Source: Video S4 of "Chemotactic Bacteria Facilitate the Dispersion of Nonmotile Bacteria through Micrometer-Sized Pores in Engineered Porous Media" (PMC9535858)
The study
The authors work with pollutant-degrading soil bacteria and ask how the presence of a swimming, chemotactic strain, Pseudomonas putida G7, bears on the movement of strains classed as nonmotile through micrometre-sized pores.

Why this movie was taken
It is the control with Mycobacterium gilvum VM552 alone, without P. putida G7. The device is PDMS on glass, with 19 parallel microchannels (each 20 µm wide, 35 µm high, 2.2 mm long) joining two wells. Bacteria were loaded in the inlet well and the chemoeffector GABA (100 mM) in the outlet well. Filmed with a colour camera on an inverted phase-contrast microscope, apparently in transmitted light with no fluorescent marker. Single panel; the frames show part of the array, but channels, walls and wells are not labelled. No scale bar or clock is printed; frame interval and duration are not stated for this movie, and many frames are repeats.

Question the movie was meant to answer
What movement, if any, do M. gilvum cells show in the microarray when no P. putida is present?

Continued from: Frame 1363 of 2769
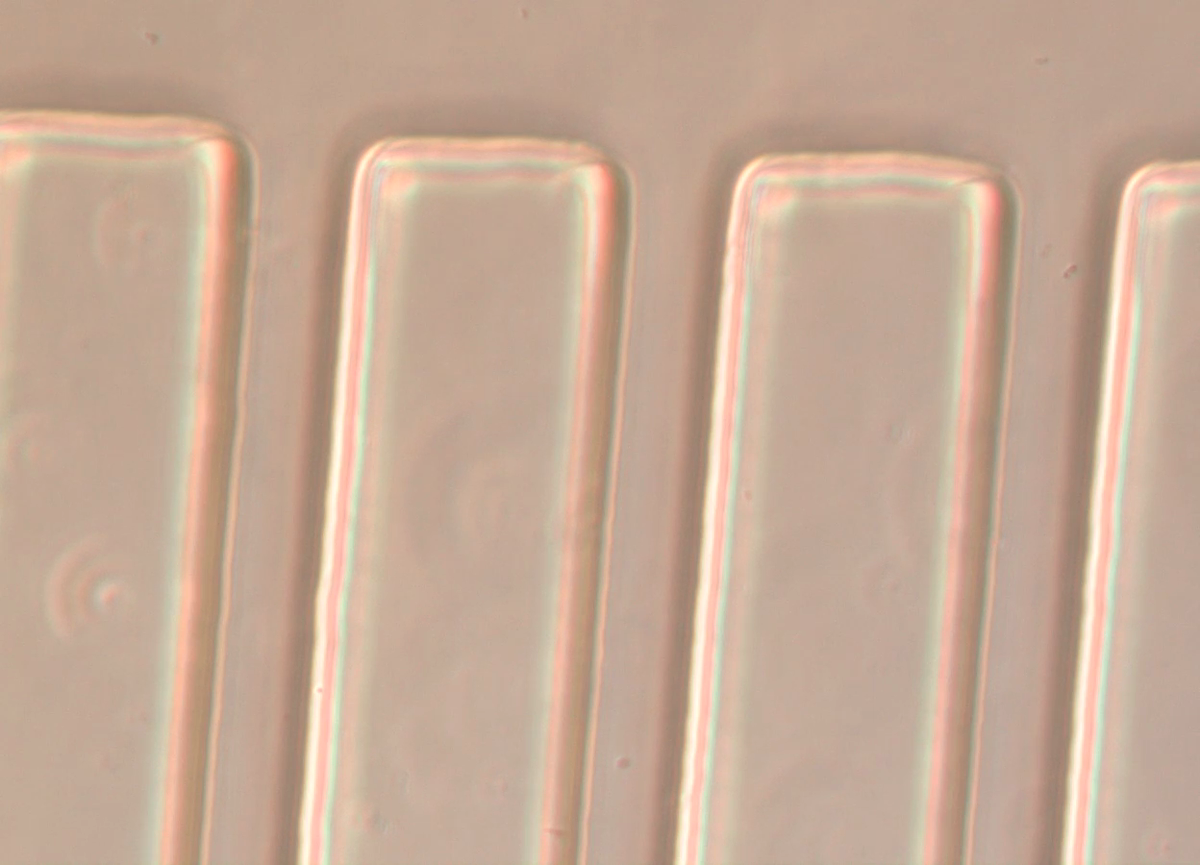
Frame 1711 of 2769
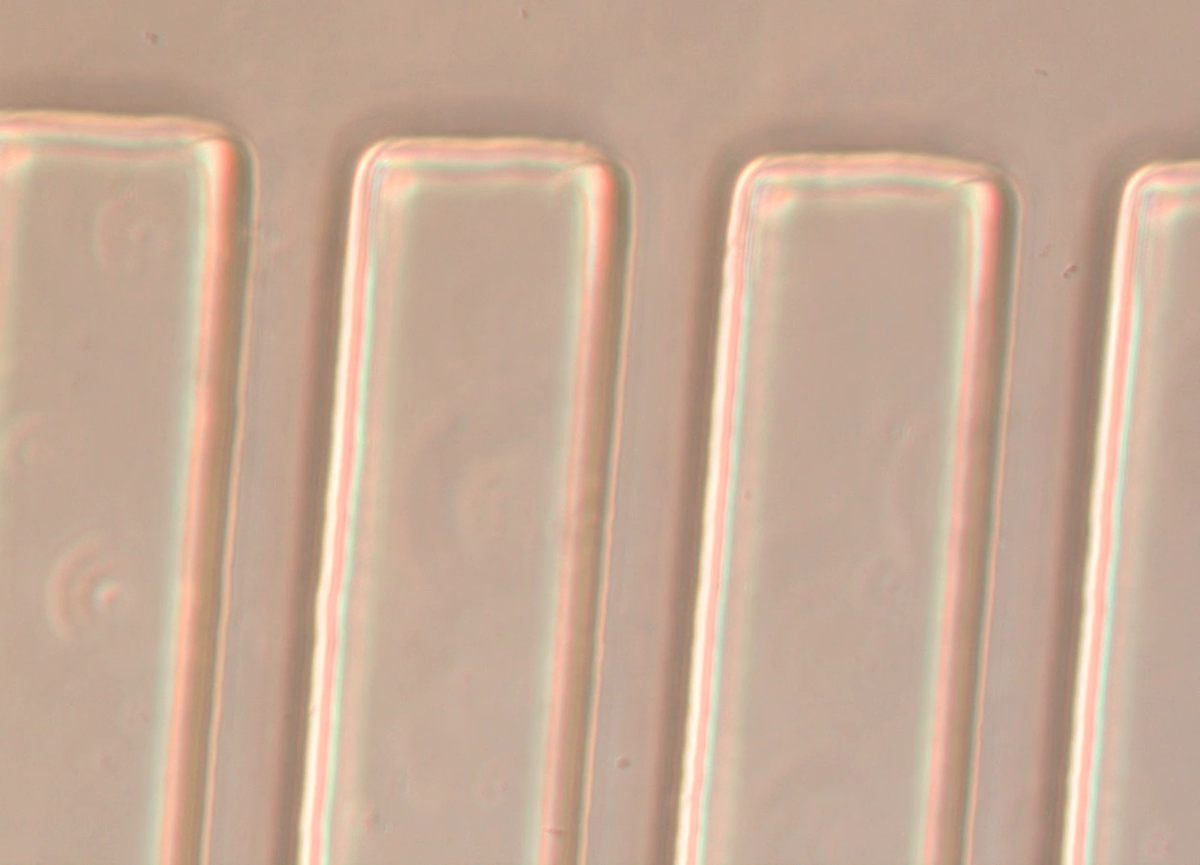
Liquid is probably carrying suspended bodies toward and down the pores. Over nearly 350 frames the body beside the far pore's wall moves about 4 µm deeper, and the blurred body in the shared space moves about 4 to 5 µm toward the blocks, judged against the 20 µm pore width. The rod elsewhere in the shared space also ends about 2 µm nearer the pores. Its step alone is within what Brownian motion predicts, but it agrees in direction with the other two.

The rod's long axis tilts differently again, as expected if collisions rotate it while any stream displaces it. A shared direction in separate bodies is poor evidence for attraction to GABA, because a nonmotile cell has no known means of climbing a gradient and slow flow explains it more simply. The paired specks near the channel mouth and the one in the neighbouring pore remain fixed, as attached cells or debris would. No cell is seen entering from the shared space.

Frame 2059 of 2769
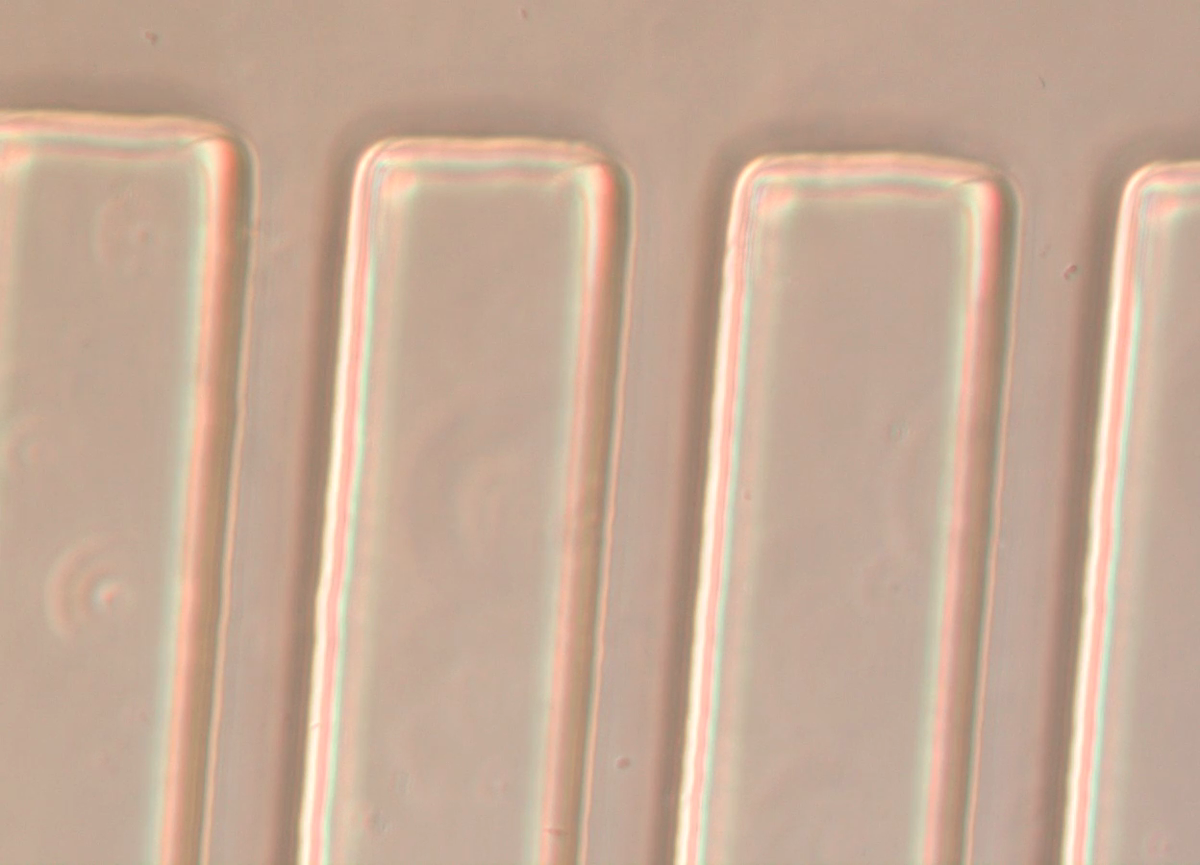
Slow flow continues to move the suspended bodies toward and into the pores. Over nearly 350 frames the body beside the far pore's wall is carried about 3 µm deeper, the rod in the shared space ends about 2 µm closer to the pores, and the blurred body elsewhere in that space gains one to two micrometres and becomes sharper. The sharpening suggests that it is nearing the focal plane, perhaps by settling.

The rod has turned to a steeper slant, so jostling still sets its orientation. Its second step in a row toward the pores could be chance taken alone, but agreement with the other bodies makes drift more likely. The direction would not identify chemotaxis: if this space is the outlet well, moving toward the pores means going down the GABA gradient.

The speck near the channel mouth stays in place, with at most a slight change at one end, as a held cell rocking or a small focus change would give. Its faint neighbour and the speck in the next pore stay fixed, and no cell is seen entering a pore.

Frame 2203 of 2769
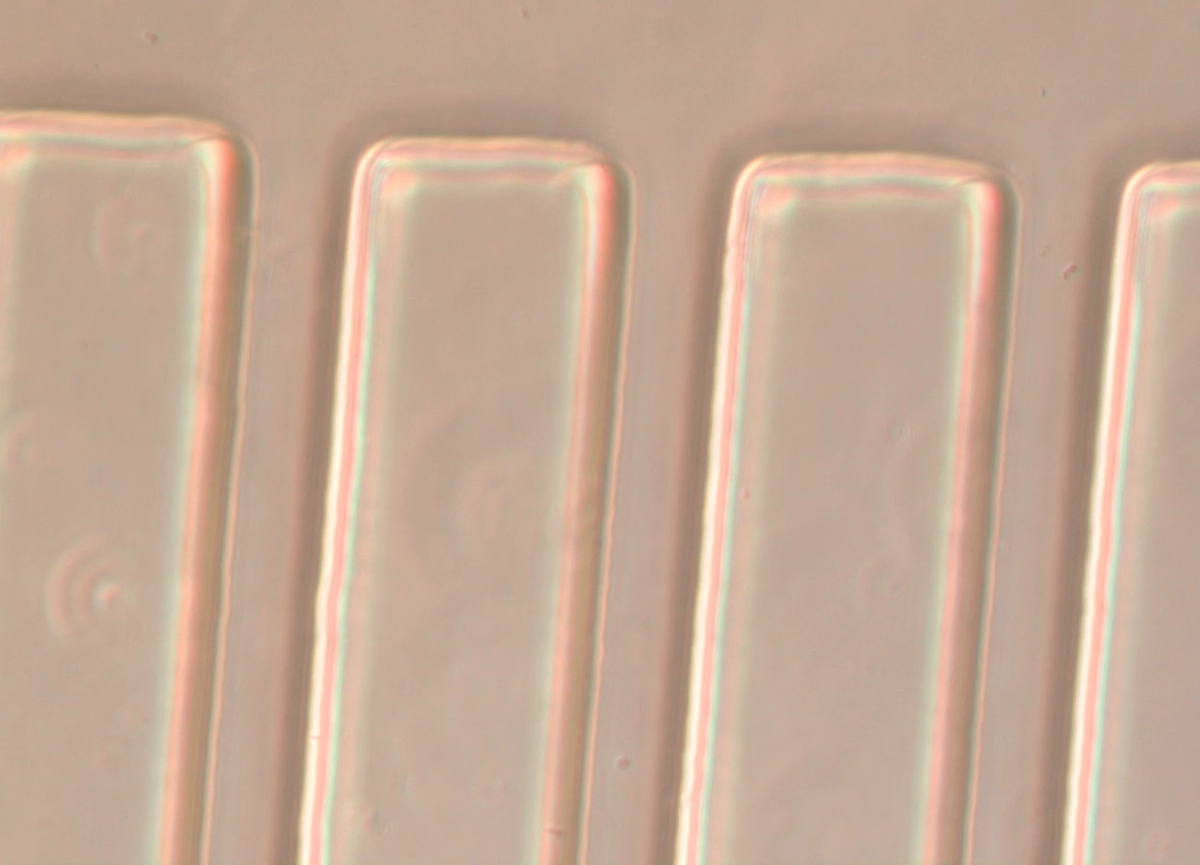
The suspended bodies keep drifting in a common direction, as slow flow would carry them. Over 144 frames the rod in the shared space ends about 2 µm closer to the pores, judged against their 20 µm width, and the body beside the far pore's wall moves about as far deeper. The blurred body in the shared space gains less than a micrometre, so diffusion still blurs the drift over short intervals.

The rod now looks shorter and rounder, as it would if it tipped toward end-on, though a slight focus change could add to this. Its third matching step would happen by chance about one time in four, so the stronger evidence for flow is that separate bodies share the direction. It makes no run into a pore.

The speck near the channel mouth keeps its place with only slight movement of one end. The speck in the neighbouring pore stays fixed, and no cell is seen entering.

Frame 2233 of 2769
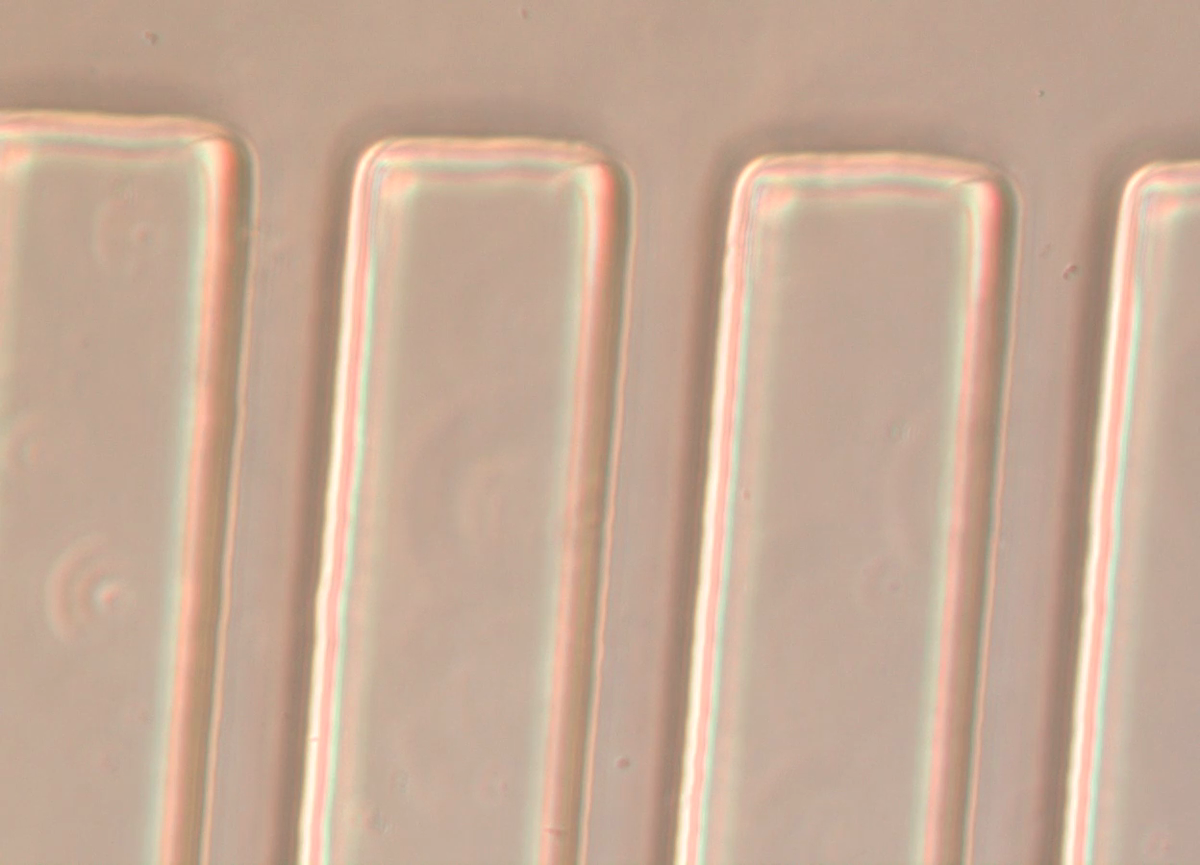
The system barely changed over these 30 frames. The rod in the shared space ends within a fraction of a micrometre of its last position and still looks short and rounded, so it probably remains tipped partly end-on or slightly out of focus. It keeps making small shifts in between, so it is not rigidly stuck. The body beside the far pore's wall gains only about 0.2 µm, which is what its steady drift predicts over so few frames.

Diffusion at the earlier pace would move the rod only about 0.7 µm, so its small net step fits slow Brownian wandering, and drift would add too little to detect. The interval is therefore a weak test of flow but still shows no sustained swimming. The specks near the channel mouth and in the neighbouring pore stay fixed, and no cell enters a pore.

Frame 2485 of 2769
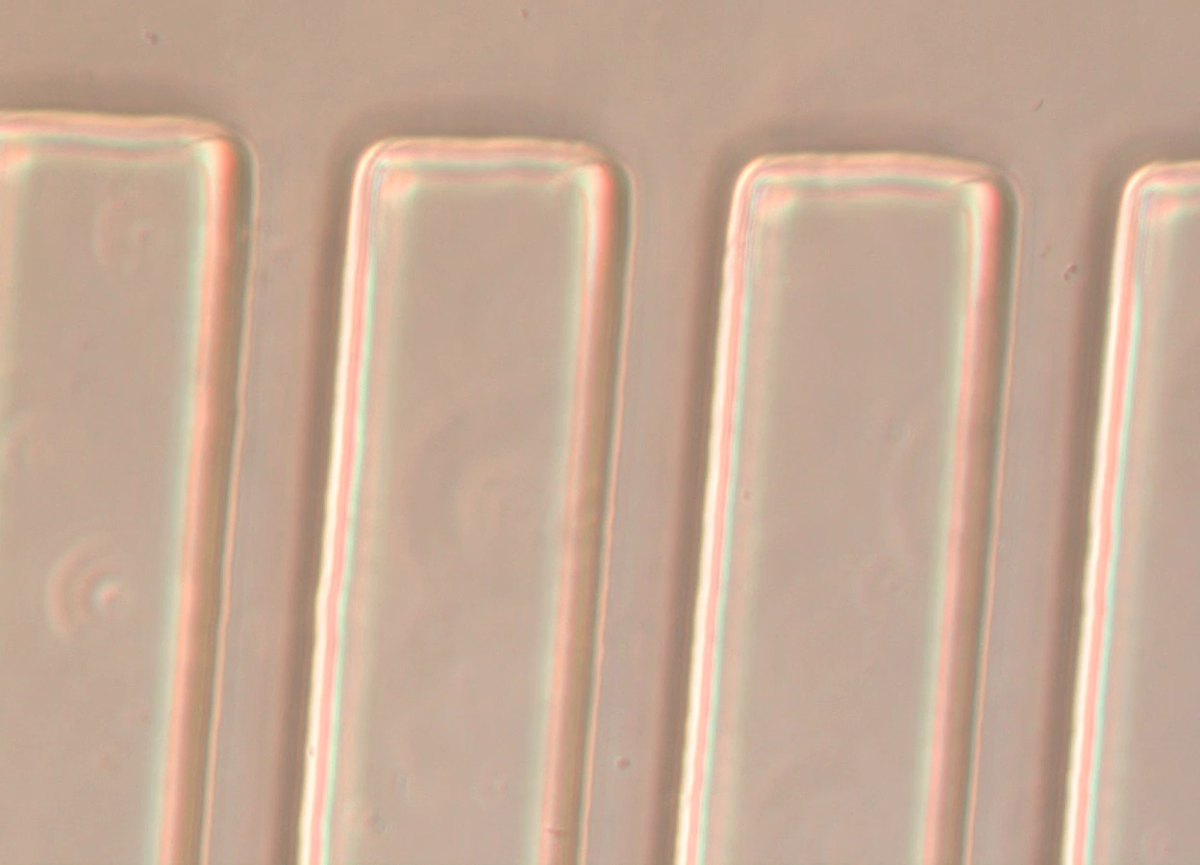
The rod in the shared space is again moved toward the pores without swimming. Over about 250 frames it ends 2 to 3 µm closer, judged against their 20 µm width, and looks like a slanted rod again, so its rounded look was temporary. The body beside the far pore's wall moves almost exactly as far deeper, and the blurred body in the shared space gains about a micrometre.

Apart from the brief pause, this is the rod's fourth interval running to end closer to the pores, about 8 to 9 µm in all. That is larger than diffusion at its pace would usually give along one direction, and the other two bodies share it. Weak flow superimposed on Brownian motion is now the best explanation. It needs no response to GABA, and the rod remains outside the pores.

The speck near the channel mouth keeps its place with a slight shift at one end, probably a held cell rocking or a focus change. The speck in the neighbouring pore stays fixed, and no cell is seen entering.

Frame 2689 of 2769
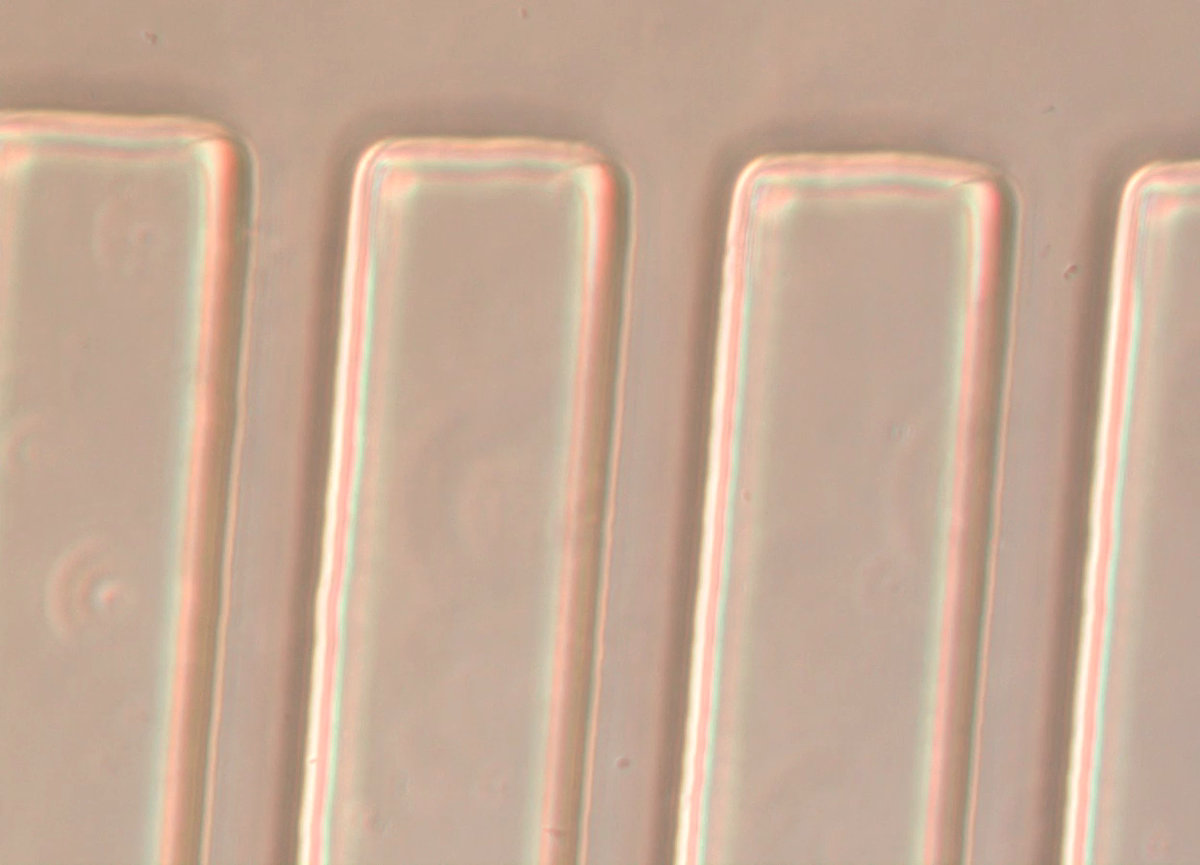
Slow drift toward the pores continues, though it reaches the bodies unevenly. The blurred body in the shared space moves nearly 4 µm toward the end of a block, and the body beside the far pore's wall is carried almost 2 µm deeper, judged against the 20 µm pore width.

The rod moves roughly 2 µm, but mostly along the row of channel mouths and only about half a micrometre toward the pores. Its long axis turns to lie more nearly parallel with the row. Such a sideways step is what Brownian motion adds on top of weak flow, so it does not argue against drift when the other two bodies still advance. It gives no support for attraction to GABA, and nothing swims.

The speck near the channel mouth, its faint neighbour and the speck in the next pore stay in place, as attached cells or debris would. No cell is seen entering a pore.

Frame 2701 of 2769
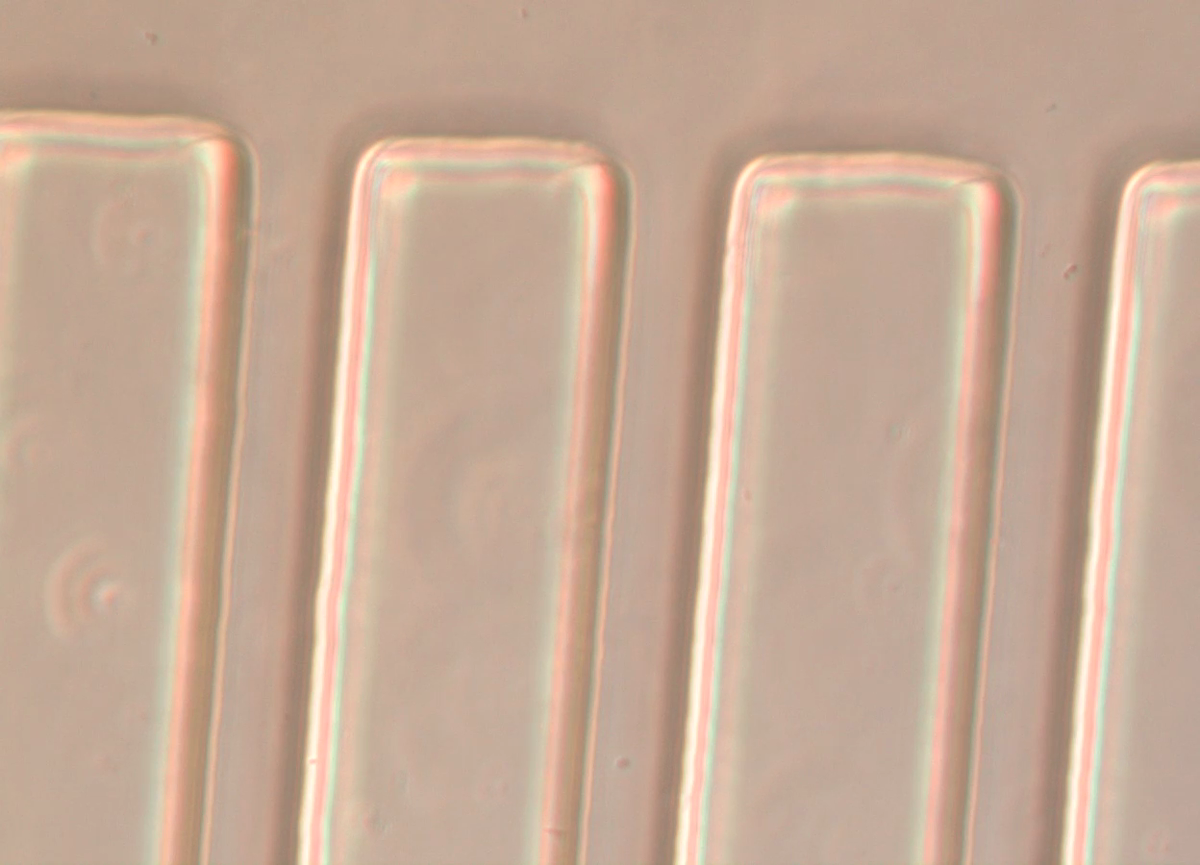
The probable cell in the shared space barely travelled over these 12 frames. It shifts by less than about half a micrometre, judged against the 20 µm pore width, and appears to tip from lying nearly parallel with the row of channel mouths toward a steeper slant. The earlier wandering predicts a diffusive step of about half a micrometre in this time, so Brownian motion is enough. A slight turn with almost no travel suits a short rod still free to rotate, though the change is near the detection limit and focus could contribute.

The interval is too brief to test for slow flow, but the rod makes no swimming run. The paired specks near the channel mouth and the one deeper in the neighbouring pore stay fixed, as attached cells or debris would, and no cell enters a pore. Nothing here suggests a response to GABA.

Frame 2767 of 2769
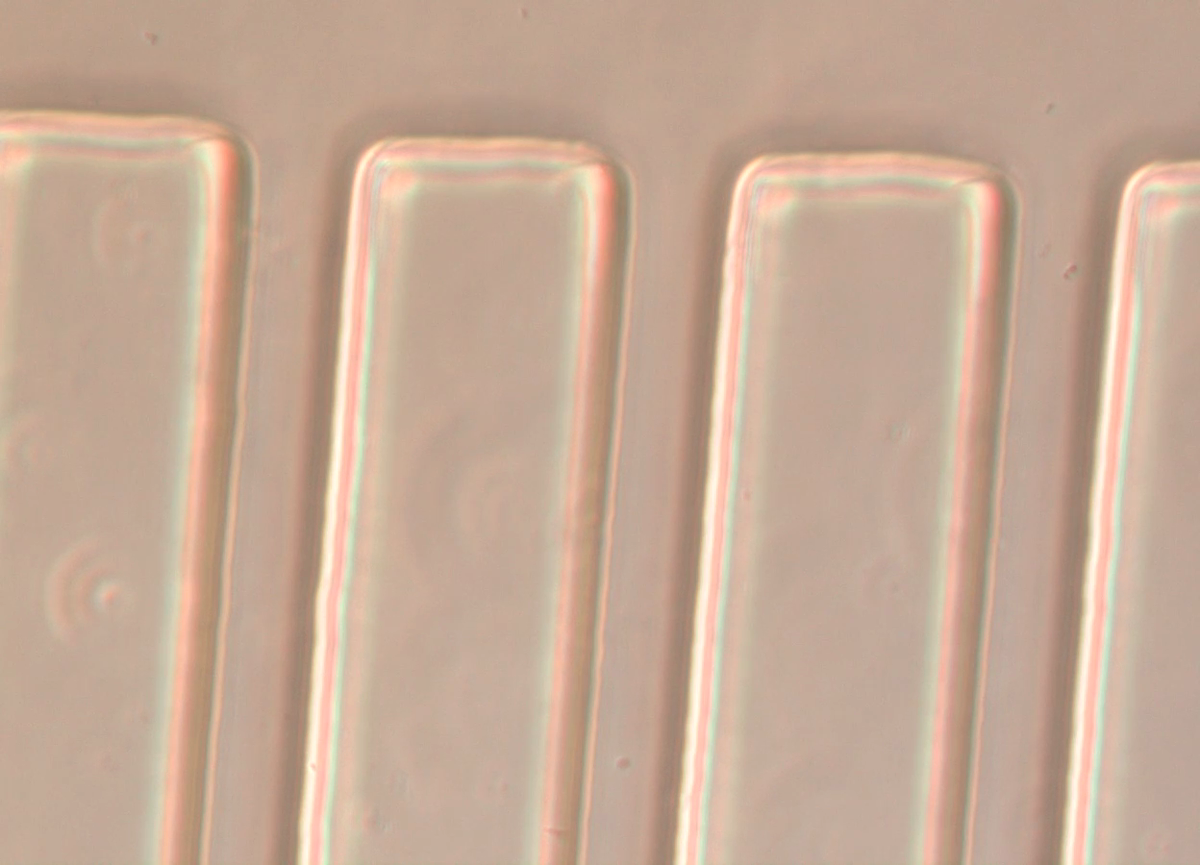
Slow flow still carries two bodies the way they were going. Over these 66 frames the body beside the far pore's wall moves about a micrometre deeper, and the blurred body in the shared space gains about a micrometre toward the end of its block. The rod ends within about half a micrometre of its last position and is still slanted. Diffusion predicts about a micrometre on average, a single random step often falls short, and the rod wanders in between, so this is not a sign of sticking.

The specks near the channel mouth and in the neighbouring pore stay fixed, and no cell enters a pore from the shared space. Across the movie, the control therefore shows bodies that jiggle and turn by Brownian motion while drifting slowly toward and down the pores, and other specks held in place. There is no swimming run and nothing that requires a response to GABA. The direction relative to GABA is not shown, none of the bodies is confirmed as *M. gilvum*, and the timing is unknown.

